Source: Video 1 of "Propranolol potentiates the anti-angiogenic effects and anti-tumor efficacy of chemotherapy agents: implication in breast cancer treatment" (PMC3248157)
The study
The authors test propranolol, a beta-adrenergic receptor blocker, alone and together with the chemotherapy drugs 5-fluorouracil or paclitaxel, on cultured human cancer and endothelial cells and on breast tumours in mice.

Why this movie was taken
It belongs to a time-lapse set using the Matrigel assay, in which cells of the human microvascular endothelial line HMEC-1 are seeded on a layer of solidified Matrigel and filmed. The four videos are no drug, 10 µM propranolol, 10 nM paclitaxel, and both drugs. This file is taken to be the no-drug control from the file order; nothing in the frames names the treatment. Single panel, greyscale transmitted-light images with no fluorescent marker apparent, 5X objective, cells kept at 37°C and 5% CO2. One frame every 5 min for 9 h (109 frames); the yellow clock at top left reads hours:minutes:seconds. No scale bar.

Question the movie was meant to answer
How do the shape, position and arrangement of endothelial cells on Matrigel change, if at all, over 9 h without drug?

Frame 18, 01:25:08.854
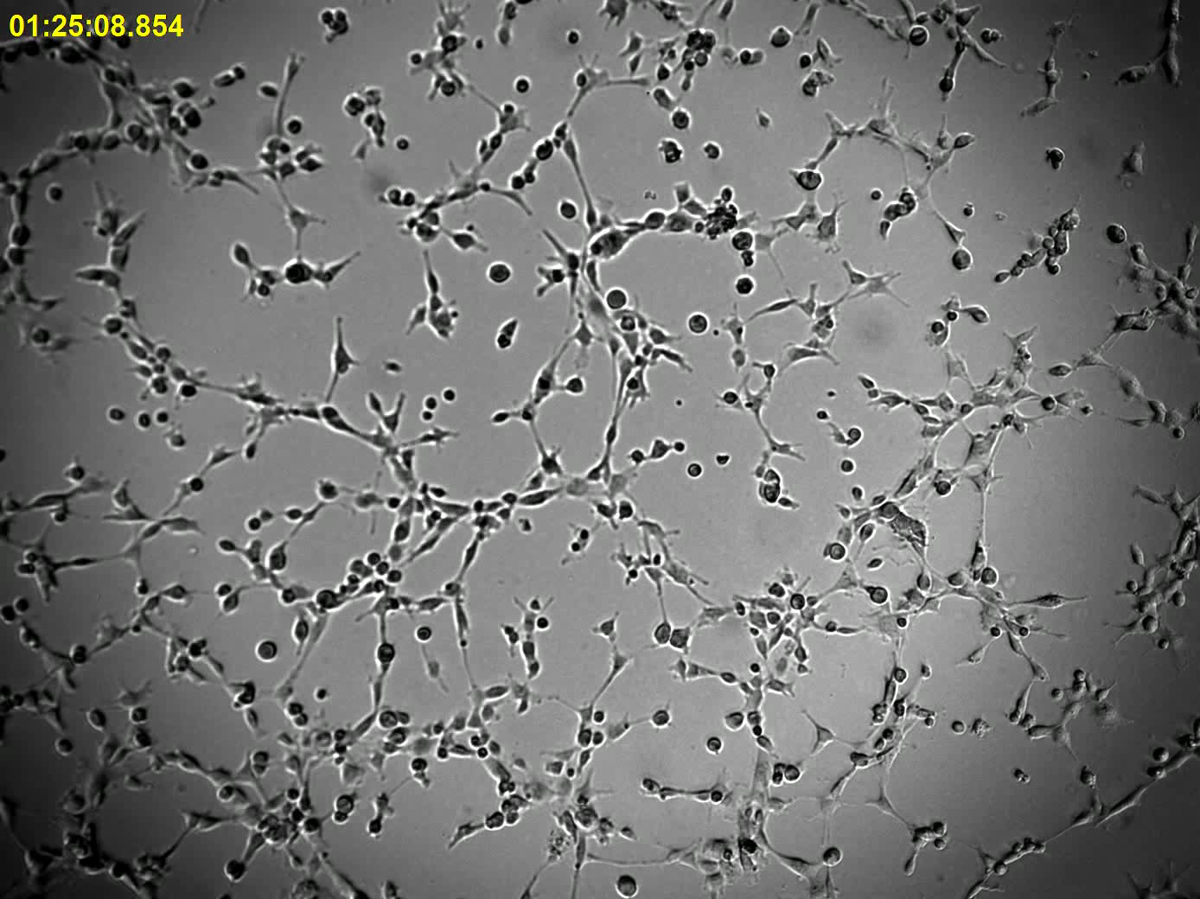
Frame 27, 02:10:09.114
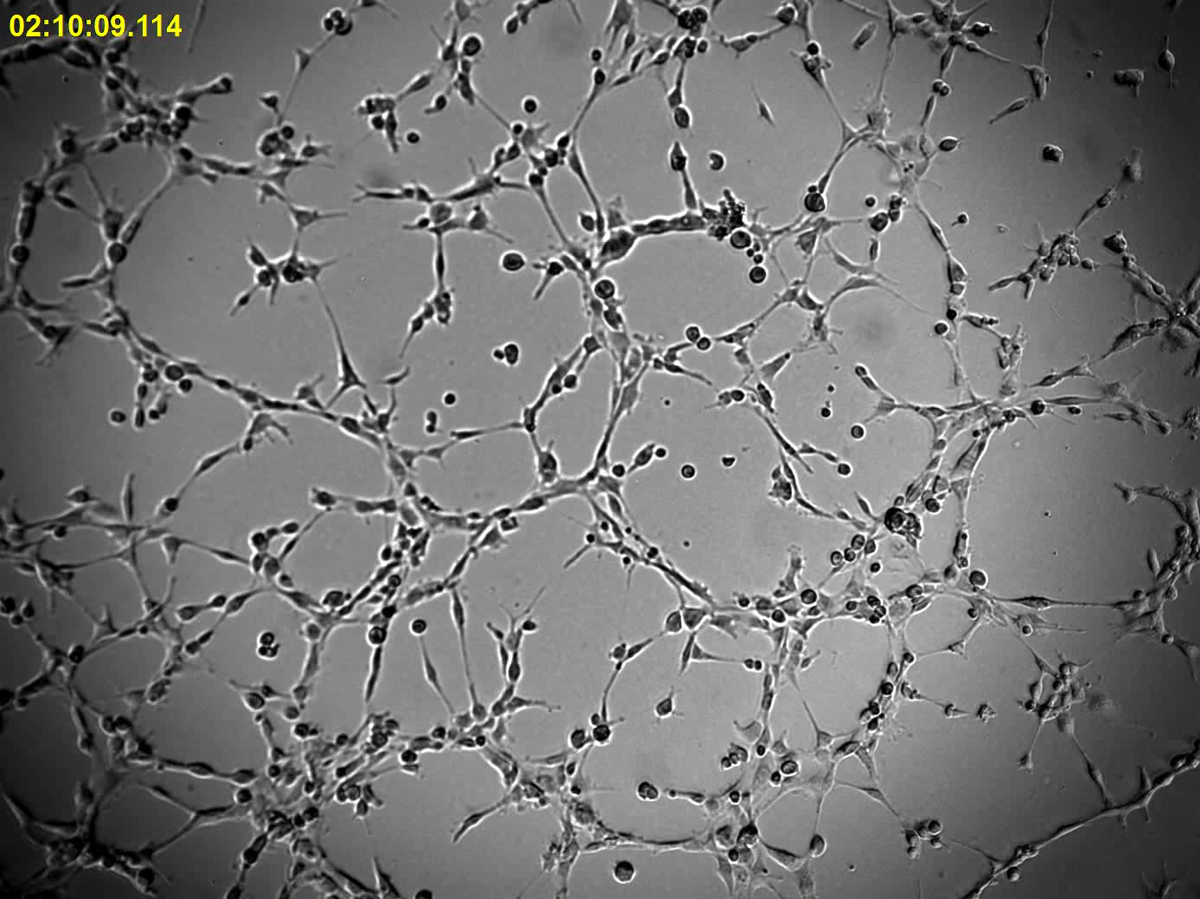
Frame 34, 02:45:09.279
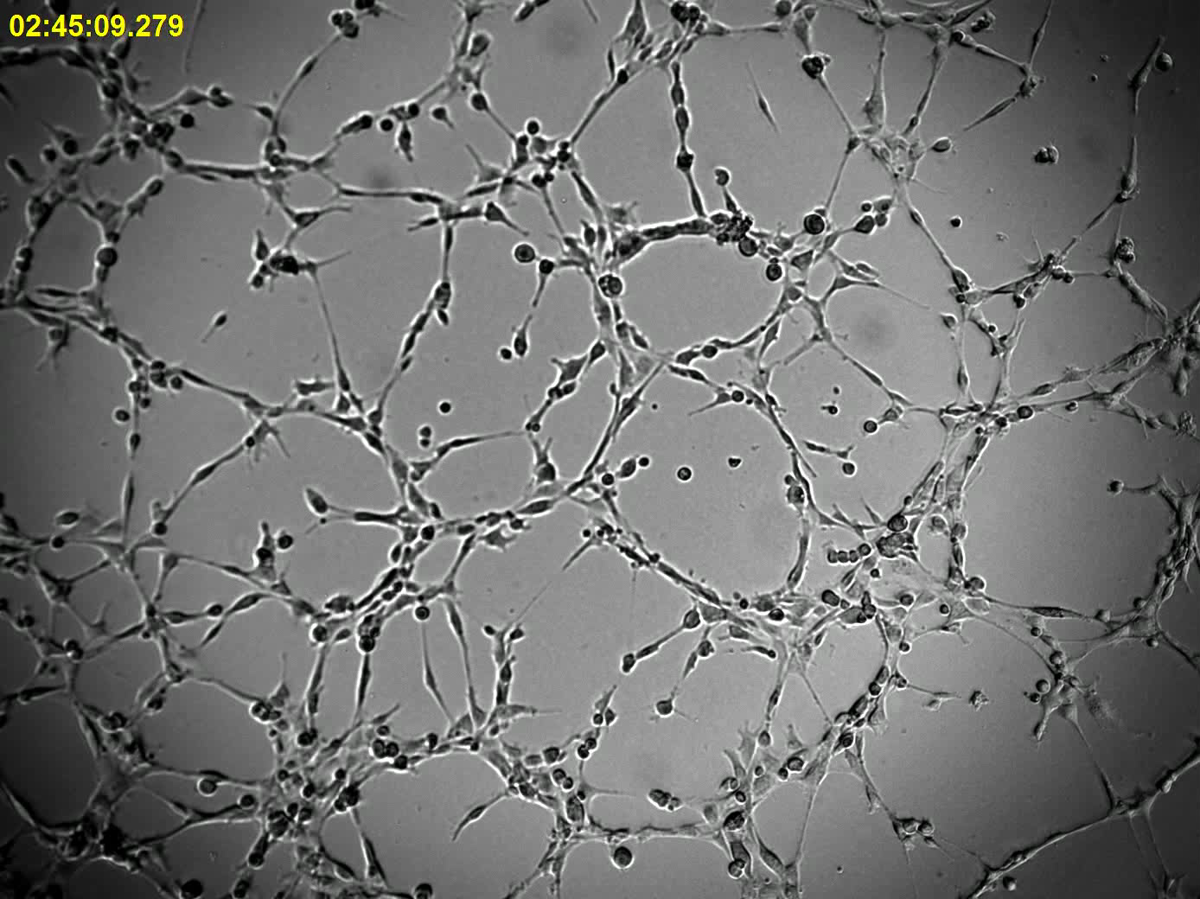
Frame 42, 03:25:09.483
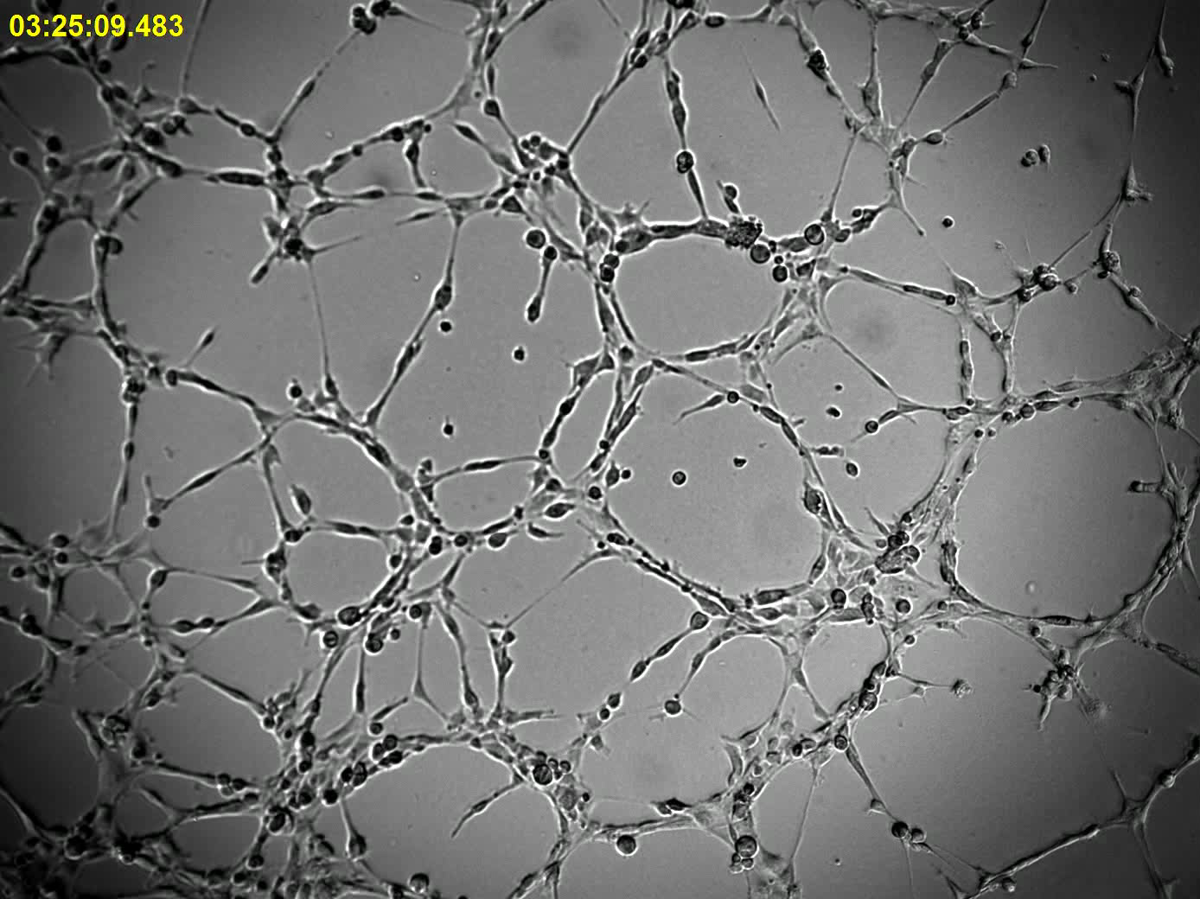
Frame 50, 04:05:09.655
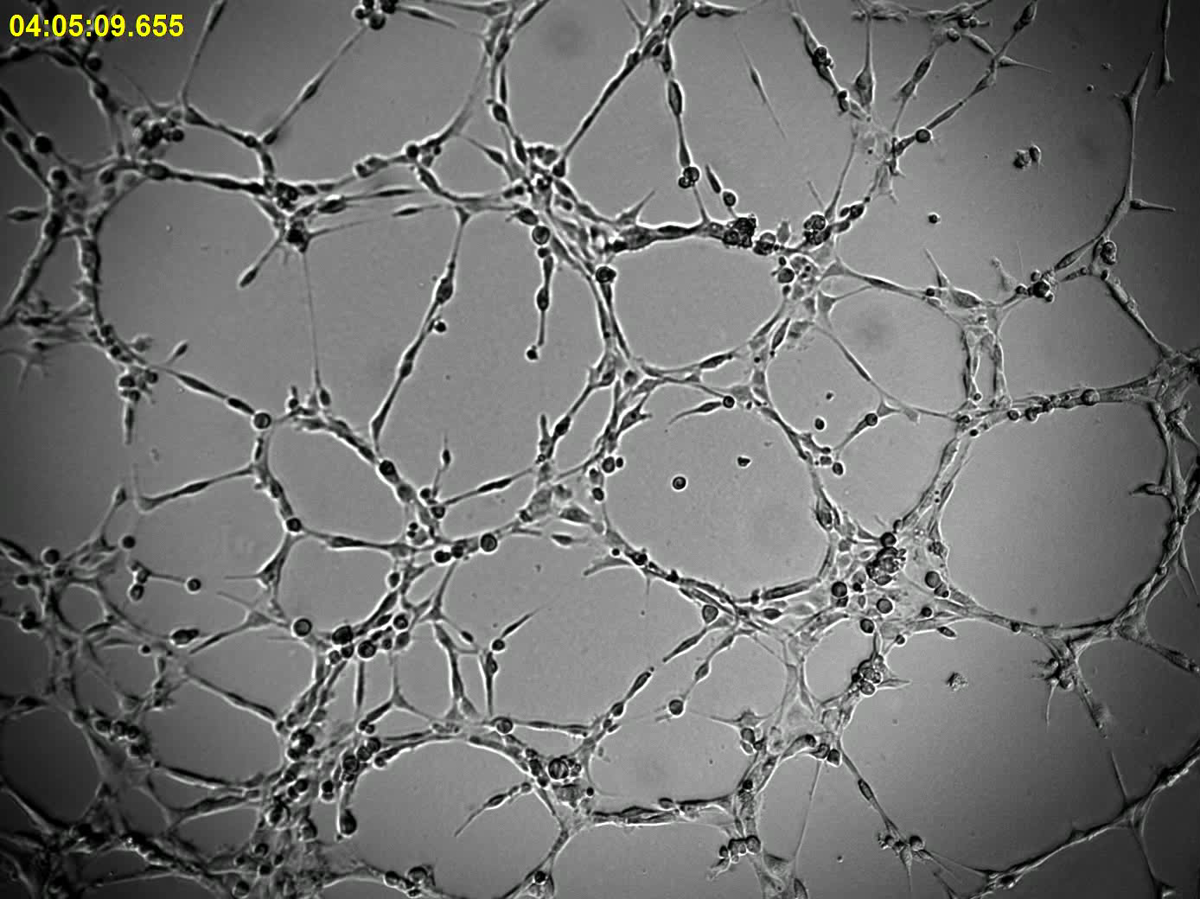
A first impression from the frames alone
Two apparently inert bodies in bare gel move steadily apart, pause, then separate again, as if the gel between them is stretching. My notes called these bodies inert and nearly stationary. By eye on the close-ups, their separation at least doubles between about 1:15 and 4:40. It then stays nearly constant from about 4:50 to 7:00 and grows again from about 7:25 to 9:00. In the late phase the heart-shaped body also shifts away toward the right-hand node, so migration of the round cell alone does not explain it. Between about 2:45 and 4:50 the mesh itself widens much less than the gap between the two bodies. Endothelial cells are known to pull on Matrigel. My inference is that the surrounding cords draw gel outward from the mesh interior, so the two bodies act as accidental strain markers. The pause would then mark a period when pulling and gel resistance balance, and the restart a renewed pull as links break and tension shifts. Slow crawling or rolling of either body remains possible.

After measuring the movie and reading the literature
Loose bodies on gel drift apart in bouts
In one loop of one endothelial network, two loose cell bodies on bare gel move apart, pause for over two hours, then move apart again; nearby gel marks spread in the same bouts but less than half as fast, so gel stretching explains only part of it.

When endothelial cells are seeded on Matrigel they pull into cords around bare windows of gel. In one window of one movie, two loose bodies remain: a round cell and a small heart-shaped, dead-looking remnant first seen at frame 14. The first reader saw them part, pause and part again, and proposed that the gel between them stretches. The tests that would settle this, beads at known depth and myosin inhibition, cannot be run here.

The motion is real. Separation rises from 24 to about 72 px by frame 58, stays near 71-73 px to about frame 90, then climbs to about 98 px. As a distance within each frame it cannot be stage drift. The remnant keeps its shape and orientation, so it slides rather than rolls and probably does not crawl (inference). The round cell elongates at the end, so it is a poor inert marker in the last bout.

Is the gel stretching? Specks in bare gel act as internal markers, at unknown depth. Long-lived specks across the whole window speak against it: in the separating phases they predict about 1 px of change where the bodies part by 8 to 25 px. From frame 46 the window narrows along the line through the bodies. Specks within 25 px of the bodies speak partly for it. They spread at 6.7, 1.7 and 4.6 px/h in the early, middle and late phases, 42, 18 and 28% of the body rate, and not in the pause (3 to 10 specks per body and phase). Beyond the reach of the cell's halo the late spreading holds, the middle is weak, and the early could not be tested. In the pause both bodies ride with the gel.

So local gel spreading is in step with the bodies but too small. I commit to a mixed cause (about 50%): gel carries them part of the way, and slip, unseen tethers or the cell's own movement does the rest. Crawling or tethers alone is about 30%, faithful strain marking about 18%. No tether was visible, though 5X could miss one. Only the motions are seen; every cause is inferred.

In 3 of 3 other movies, all drug-treated, loose body pairs also part faster than speck pairs, but windows are not independent and the pause was not tested.

The source paper measures tube area; its text and Figures 2, 4 and 5 and supplement do not mention this. Gel recruitment beneath networks and cell-gel co-movement are published. What is left is a single case of bodies outrunning adjacent gel marks.

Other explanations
1. Crawling or unseen tethers alone, about 30%. For: gel accounts for under half the motion in every separating phase; B moved about -13 px/h in y in frames 45-57 while specks 16-26 px away moved -2 to -4; A elongates late; loose bodies drift toward cords relative to specks in all 4 movies (mean 1.5-3.3 px/h, clear in 3; other2 1.5 +- 1.5). Against: B looks inert; no filament seen at high contrast, though 5X could miss one; nearby gel shares the phases.
2. Bodies as faithful strain markers (first reader's claim), about 18%. For: same phases; A to speck S3 distance rose 31 to 57, stayed near 58, rose to 72. Against: the 18-42% figure, and the mesh narrowing after frame 46. It survives only if specks lie deeper than a more strained surface; depth is untested.
3. Rolling: excluded for B; not testable for A.
4. Drift, focus or tracking artefact, under 2%: relative distance, smooth tracks, visible by eye.

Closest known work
Nearest: PMC6327038 (opened, passages): endothelial cells on Matrigel with embedded microspheres deform and permanently recruit gel beneath the forming network. Same: gel displacement toward cords in this assay. Differs: embedded beads; the passages read do not compare loose surface bodies with gel marks or show bouts within one mesh.
PMC6834294 (opened, passages): contractile cells tear and creep the Matrigel into a network; the HUVEC movie legend notes co-movement of cells and gel. Same: pull and plastic creep. Differs: no marker comparison inside bare holes in the passages read.
Left as new: only that, in one mesh, two loose bodies part in bouts and outrun adjacent gel marks. Other hits were not opened.

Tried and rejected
First centroid track used wrong seeds, redone. First population script gave no output, rewritten. The affine field of sparse specks alone suggested no gel stretch; close specks softened this. Hand-averaged 35-40% from a check is replaced by the axis-projected 42, 18 and 28% of a check. S1 columns of a check followed a wrong speck and are ignored. Mesh-area fill leaked. No tether found. Rolling of B rejected.

